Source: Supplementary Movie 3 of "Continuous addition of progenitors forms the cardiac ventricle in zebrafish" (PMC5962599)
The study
The authors made transgenic zebrafish carrying reporters driven by 3.2 kb of DNA upstream of the cardiopharyngeal gene tbx1. They use live imaging, lineage tracing and FGF inhibition to study where heart progenitors lie and how they move while the heart forms.

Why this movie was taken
It follows cardiac reporter cells live, where earlier work relied mainly on end-point analysis. One untreated tbx1:EGFP;drl:mCherry embryo is filmed by light-sheet microscopy. Green is the tbx1 reporter, which marks an anterior domain including heart-forming mesoderm. Magenta is the drl reporter, which marks lateral plate mesoderm early and, from earlier work, first heart field lineages and endocardium later. Single panel: maximum intensity projection, dorsal view of the anterior region, anterior to the top right corner. Filmed from the 14-somite stage (16 h post fertilization) to about 23 h, one stack about every 7.5 min. No clock or scale bar is visible in the frames supplied.

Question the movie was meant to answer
Where are the green and magenta cells in the heart-forming region over this period, how do they move, and how are the two populations arranged relative to each other?

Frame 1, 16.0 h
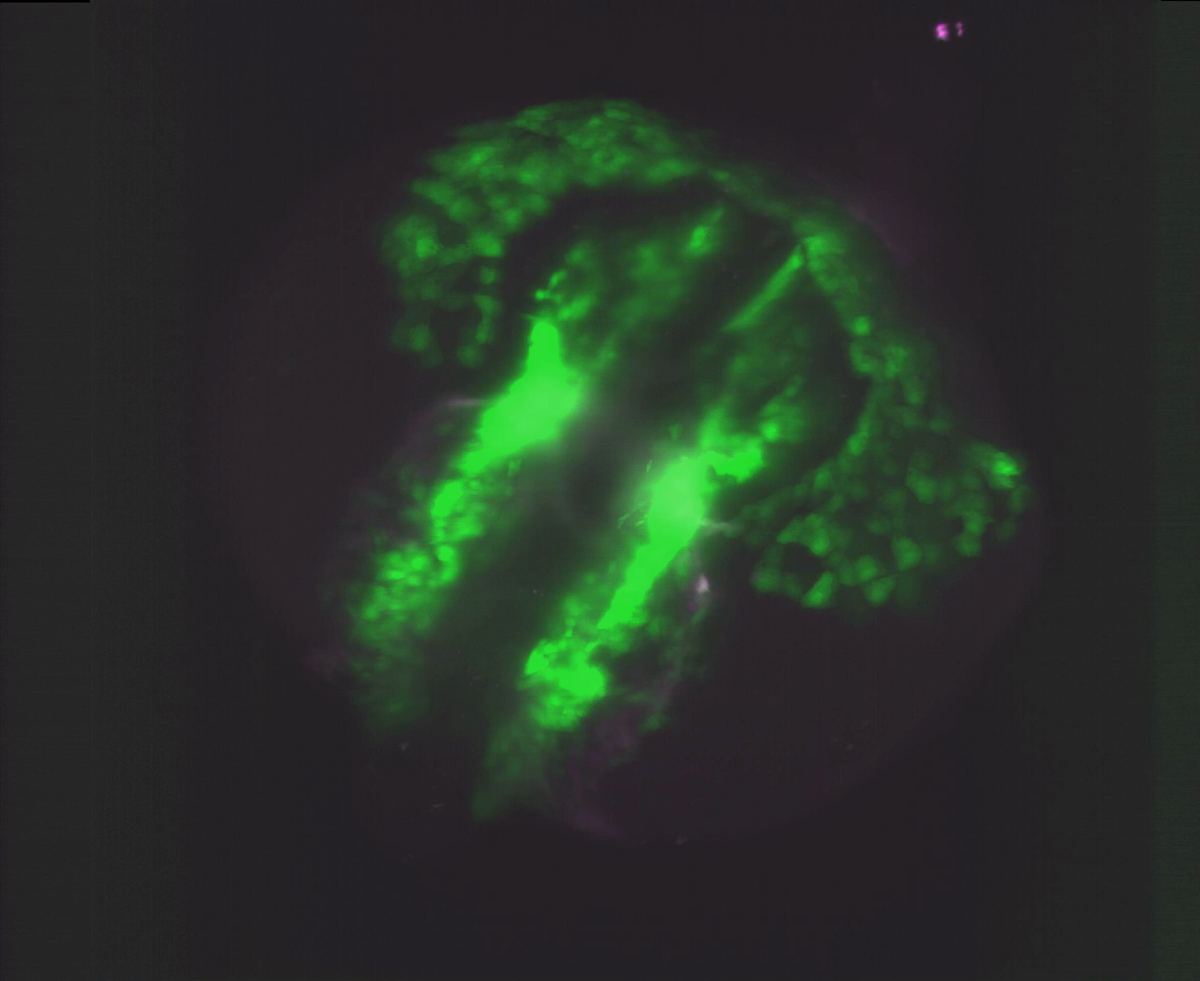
The zebrafish heart begins as two sheets of anterior lateral plate mesoderm, one on each side of the embryo. In earlier work, myocardial progenitors migrate toward the midline as epithelia over the endoderm and meet at about 18 to 20 somites to form a disc that later extends into a tube. Endocardial precursors travel ahead of them and reach the midline by about 15 somites (PMC9148566). First heart field cells build the initial tube, and later-differentiating cells add to its poles. The nearby tbx1 domain also includes pharyngeal precursors. The two reporters can therefore test whether these populations mix or stay ordered as they converge.

At 14 somites the embryo is still bilateral: tbx1 reporter cells form two separate stripes beside an unlabelled midline, where the neural tissue lies. The reporter saturates in the middle of each stripe, so cells cannot be separated there; toward the posterior, individual cells are resolved. These stripes probably combine cardiac and pharyngeal precursors, and the projection cannot assign depth. The large, rounded tbx1-positive cells arching around the front of the head are probably hatching gland, not heart.

The drl reporter is dim but already patterned. Faint traces follow the outer edges of the stripes, and a blurred patch lies under the inner part of each stripe at the same head-to-tail level. These paired patches are probably deep endocardial precursors on their way to the midline, though no single cell is resolved. Slow mCherry maturation or low expression may hide further drl cells.

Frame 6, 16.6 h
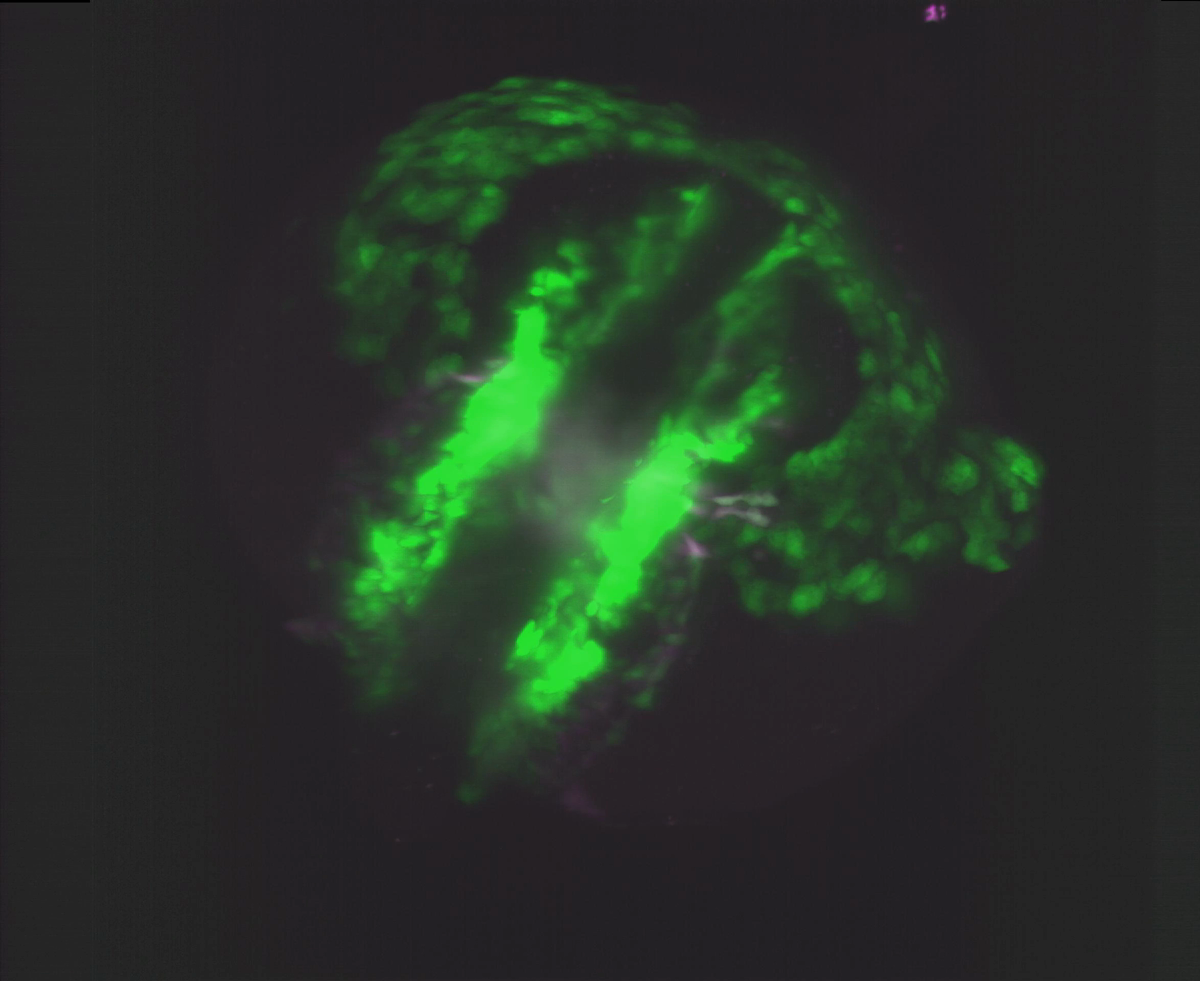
The first cells of the heart field converge now: the two blurred drl-positive patches, one under each stripe at 16.0 h, draw together and by about 16.5 h form a single patch between the stripes, which then brightens. Its place, depth and timing match endocardial precursors, which in earlier work leave the sides at about 12 somites and reach the midline by 15 somites, 16.5 h (PMC9148566). Scattered tbx1 light does not explain it, because the patch leaves the stripes while the tbx1 tissue stays. No individual cell can be followed.

The tbx1 stripes remain separate on either side of the neural midline, but their inner faces come closer by roughly a fifth to a quarter at the level of the patch, and scarcely at all farther posterior. Most of that comes from the right stripe, so a small roll of the embryo may contribute. The saturated part of each stripe looks narrower, which could reflect rearrangement, although cells cannot be resolved inside it.

Laterally, slender cells or processes carrying signal in both channels reach outward from the stripes, lengthening most where they approach the presumed hatching gland. They are probably migratory lateral plate derivatives, perhaps early myeloid or endothelial cells, rather than converging cardiomyocyte precursors. The presumed hatching gland cells stretch along their arc as the sheet spreads outward, consistent with migration over the yolk.

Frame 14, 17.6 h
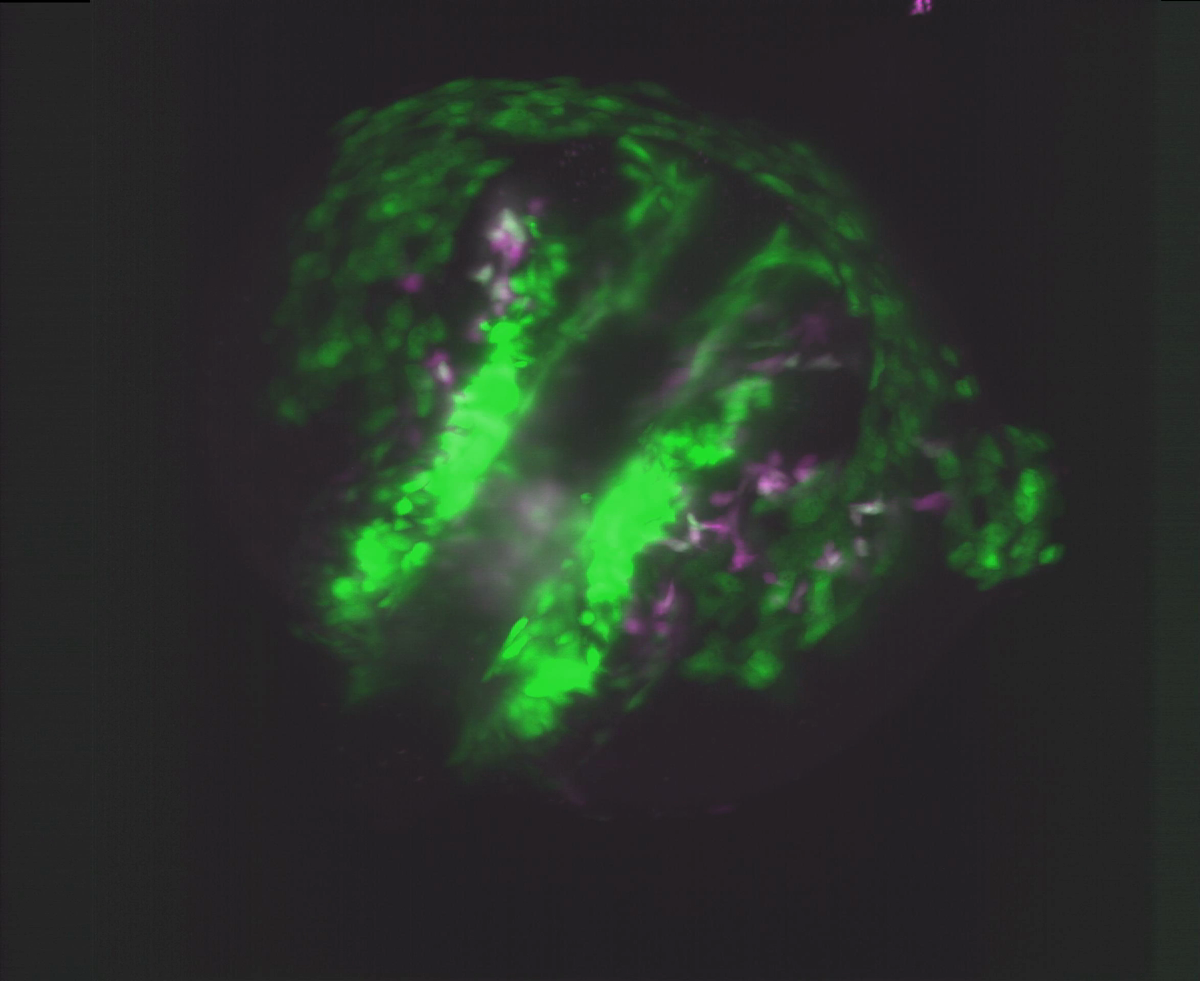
Migratory cells are leaving the lateral plate mesoderm, while the presumed endocardial precursors hold the midline and the tbx1 fields stay on their own sides. The slender drl-positive cells seen earlier beside the stripes have become a scattered population of separate, branched cells. On one side they spread outward among the presumed hatching gland cells; on the other, most collect beside the anterior end of the tbx1 stripe. Some carry both reporters, others mainly drl. Their dispersal and changing shapes strengthen the myeloid interpretation: in earlier work, drl reporters mark migrating myeloid precursors beside merging endocardial precursors at 16 somites (PMC4560818). Some, especially the elongated cells beside the head, could still be endothelial.

The gap between the tbx1 stripes no longer narrows, so sustained closure of the dense stripes is not visible. The drl-positive patch between them stays single and centred, and a brighter core begins to stand out inside its blurred halo. This fits endocardial precursors gathering at the midline before the myocardium arrives, but no individual cells can be traced there.

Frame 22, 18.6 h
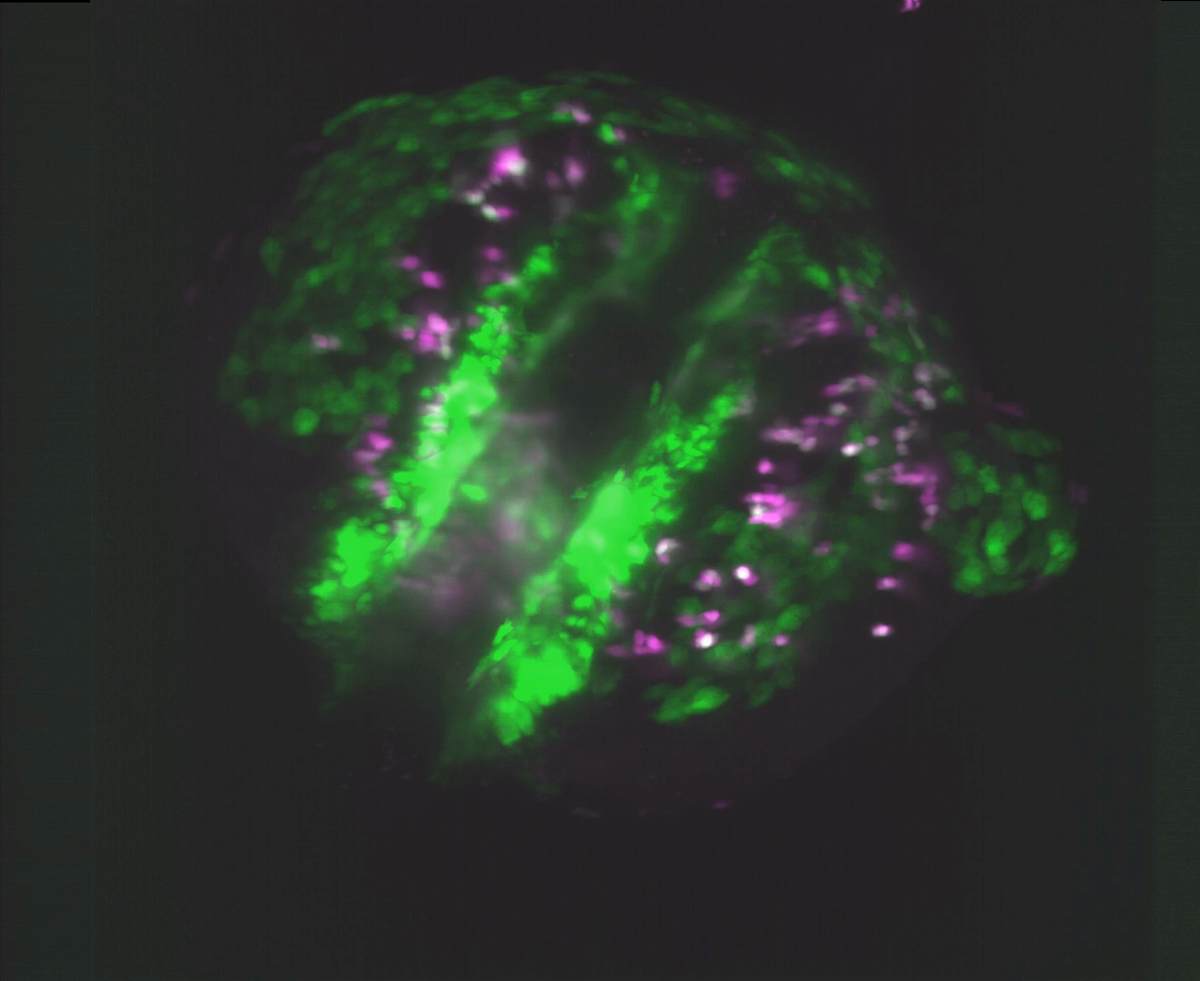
Myocardial precursors now appear to be joining the presumed endocardial cells already at the midline, below the neural tissue. The blurred drl patch has sharpened into a compact bright core with short, faint streaks around it, some with tbx1 signal, and by about 18.5 h small tbx1-positive cells lie in the gap just inside the stripes, beside the core. The place and order fit myocardium approaching endocardium from the sides, but the cells are too deep and blurred to trace or identify. The dense stripes themselves have not closed in, so much of their tbx1-bright tissue may be pharyngeal, or cardiac cells may be moving inward beneath it.

The first left-right difference also appears. The core stays midway between the stripes, but the broad drl signal around it now extends farther beneath the left stripe, with no match on the right. This could be early leftward bias of the heart field, local myeloid cells overlapping it, or tilt.

Laterally, the drl-positive cells have spread further on both sides, including around the front of the head. Many that were branched are now compact and rounded, especially beside the posterior half of the right stripe. This fits migrating macrophages pausing, changing shape or dividing, though no division is resolved. Their higher count could also reflect rising mCherry.

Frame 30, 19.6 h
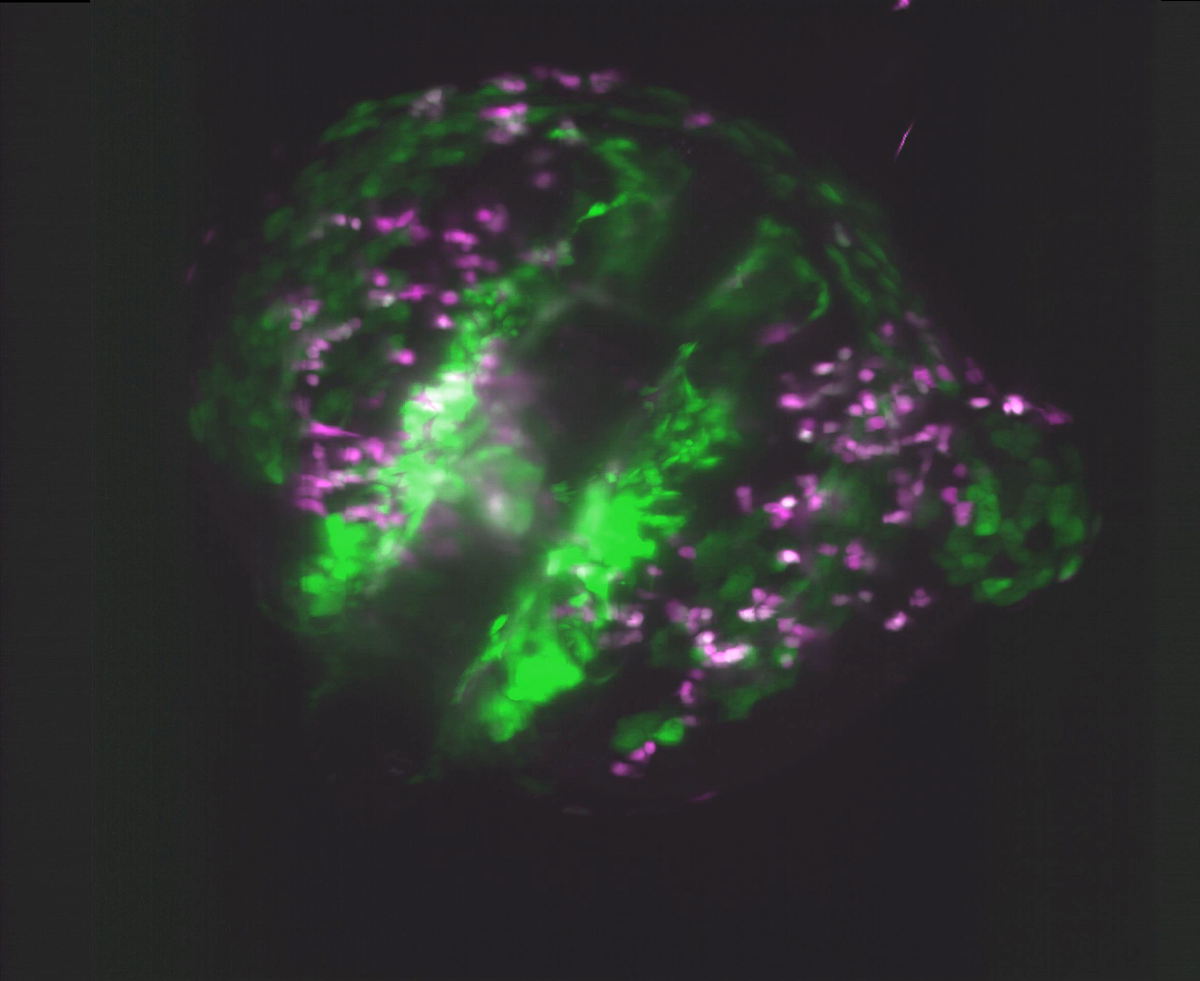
The heart-forming cells now appear to be assembling into a shared midline structure while drl-positive tissue becomes clearly asymmetric. The faint streaks between the stripes condense by about 19.1 h into a rounded lobe, with tbx1-positive tissue curving around a paler core carrying both signals and a tbx1 band linking it to the left stripe. This probably represents myocardial precursors gathering around drl-positive endocardium as the cardiac disc forms. Since the dense stripes remain apart, the heart is probably built from deeper cells while much of the stripe tissue is pharyngeal.

The lobe joins only the left stripe, and drl signal rises within the middle of that stripe, through co-expression or overlap in depth. The centre of the broad drl signal moves from about one fifth to nearly half of the gap's width left of the midline since 18.6 h. This could mean early leftward bias or drl expression switching on in left-lying cardiac cells, although overlying myeloid cells or tilt could exaggerate it. At the right stripe's anterior end, tbx1 cells loosen and extend thin processes.

Drl-positive cells continue dispersing, reaching the head's front rim and the outer hatching gland, consistent with macrophage spread over the yolk.

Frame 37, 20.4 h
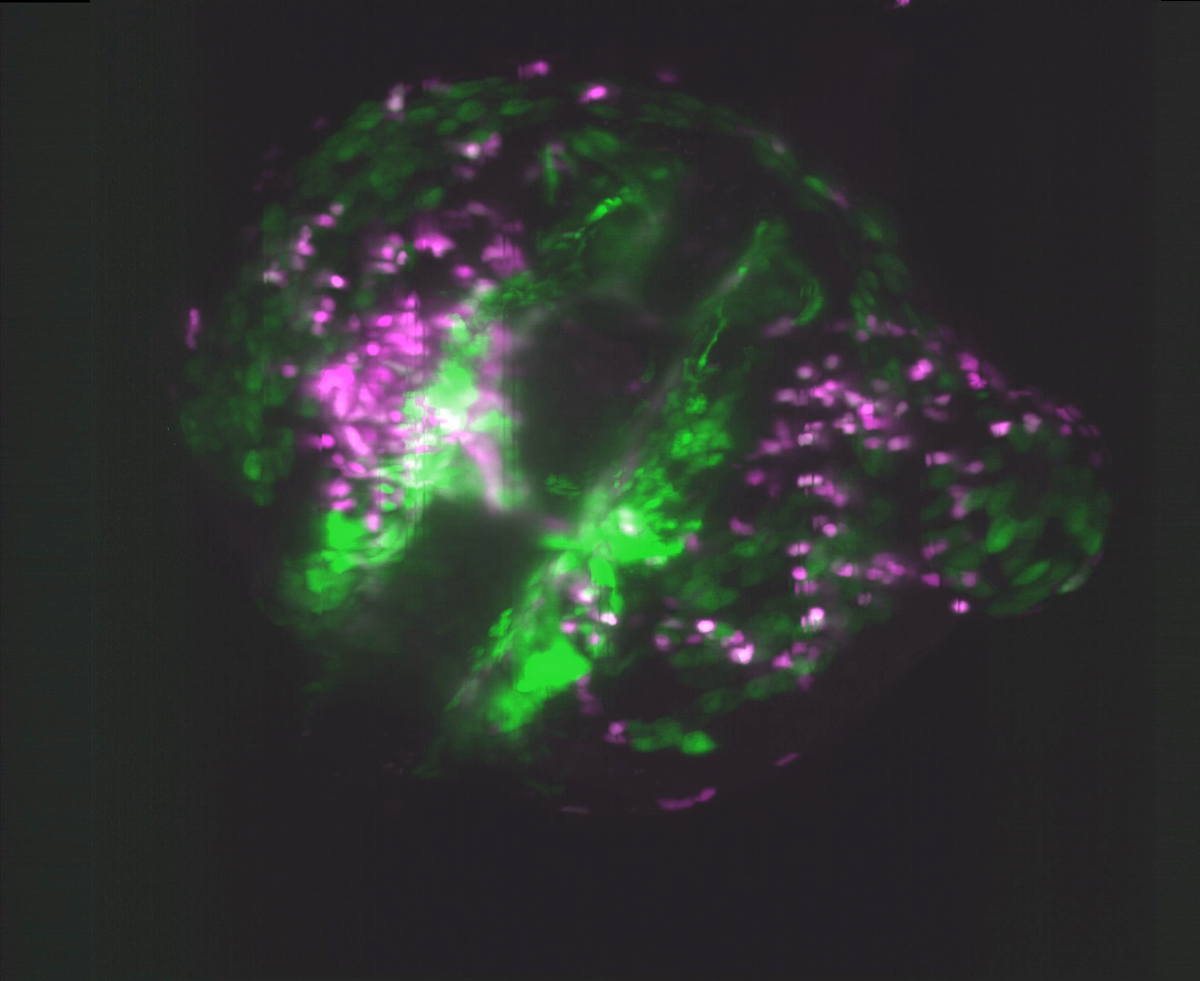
The heart rudiment now appears to be changing from a rounded disc into a cone or early tube that leans to one side. The lobe's curved tbx1-positive outer edge shrinks while its pale core draws out into a drl-rich strand, clearest from about 20.2 h, running from the midline back toward the linked stripe. The strand is probably endocardium, perhaps with first heart field myocardium; the tbx1 cells beside it may be later-adding progenitors, though projected overlap could imitate that order. In a dorsal view the linked stripe is on the left, which favours true leftward displacement, although tilt remains possible. Faint signal extends from the strand's midline end toward the right stripe.

Drl-positive cells build up just outside the left stripe from about 19.9 h into a dense cluster with no right-side match. It could be the heart's leftward, venous side coming into view, gathering macrophages, or both.

The right stripe's tbx1 cells extend a thin file forward beside the head, possibly vascular.

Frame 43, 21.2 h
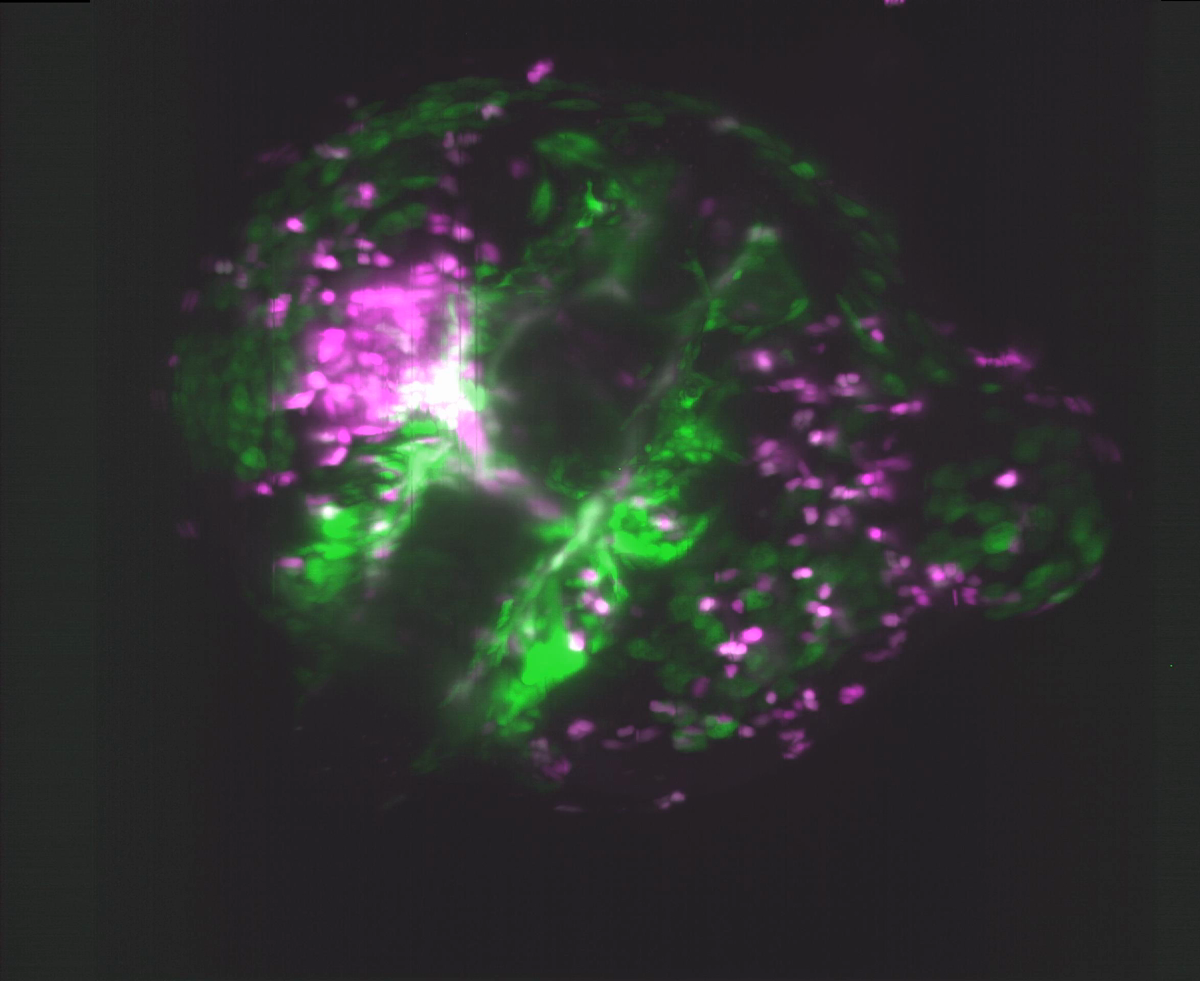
The heart rudiment is now probably extending leftward as a tube and may be starting to twitch. The drl-positive cells outside the left stripe draw together, mainly from about 20.8 h, into a dense mass with a clearer anterior edge. Its inner end merges with a brightening zone of both signals, and the strand continues from there to the midline. This continuity favours a drl-rich first heart field portion on the outer, venous side, although separate cells around the mass may still be macrophages.

From about 20.9 to 21.2 h the posterior edge of the mixed-signal zone, smooth before, becomes comb-like, as expected if tissue moves between slices of a stack. Early contraction would do this, but so could jostling of the embryo, and rate and rhythm cannot be judged.

The order from outside to midline is drl-rich tissue, then mixed signal, then a strand flanked by tbx1 cells. It fits later-adding tbx1 progenitors near the arterial end, but saturation and projection prevent calling the mixed zone true co-expression.

The strand narrows and its link to the right stripe sharpens. There, a two-signal line follows the stripe's inner edge, probably endothelium of the lateral dorsal aorta, suggesting that the endocardium is joining forming arteries. No lumen or flow is visible.

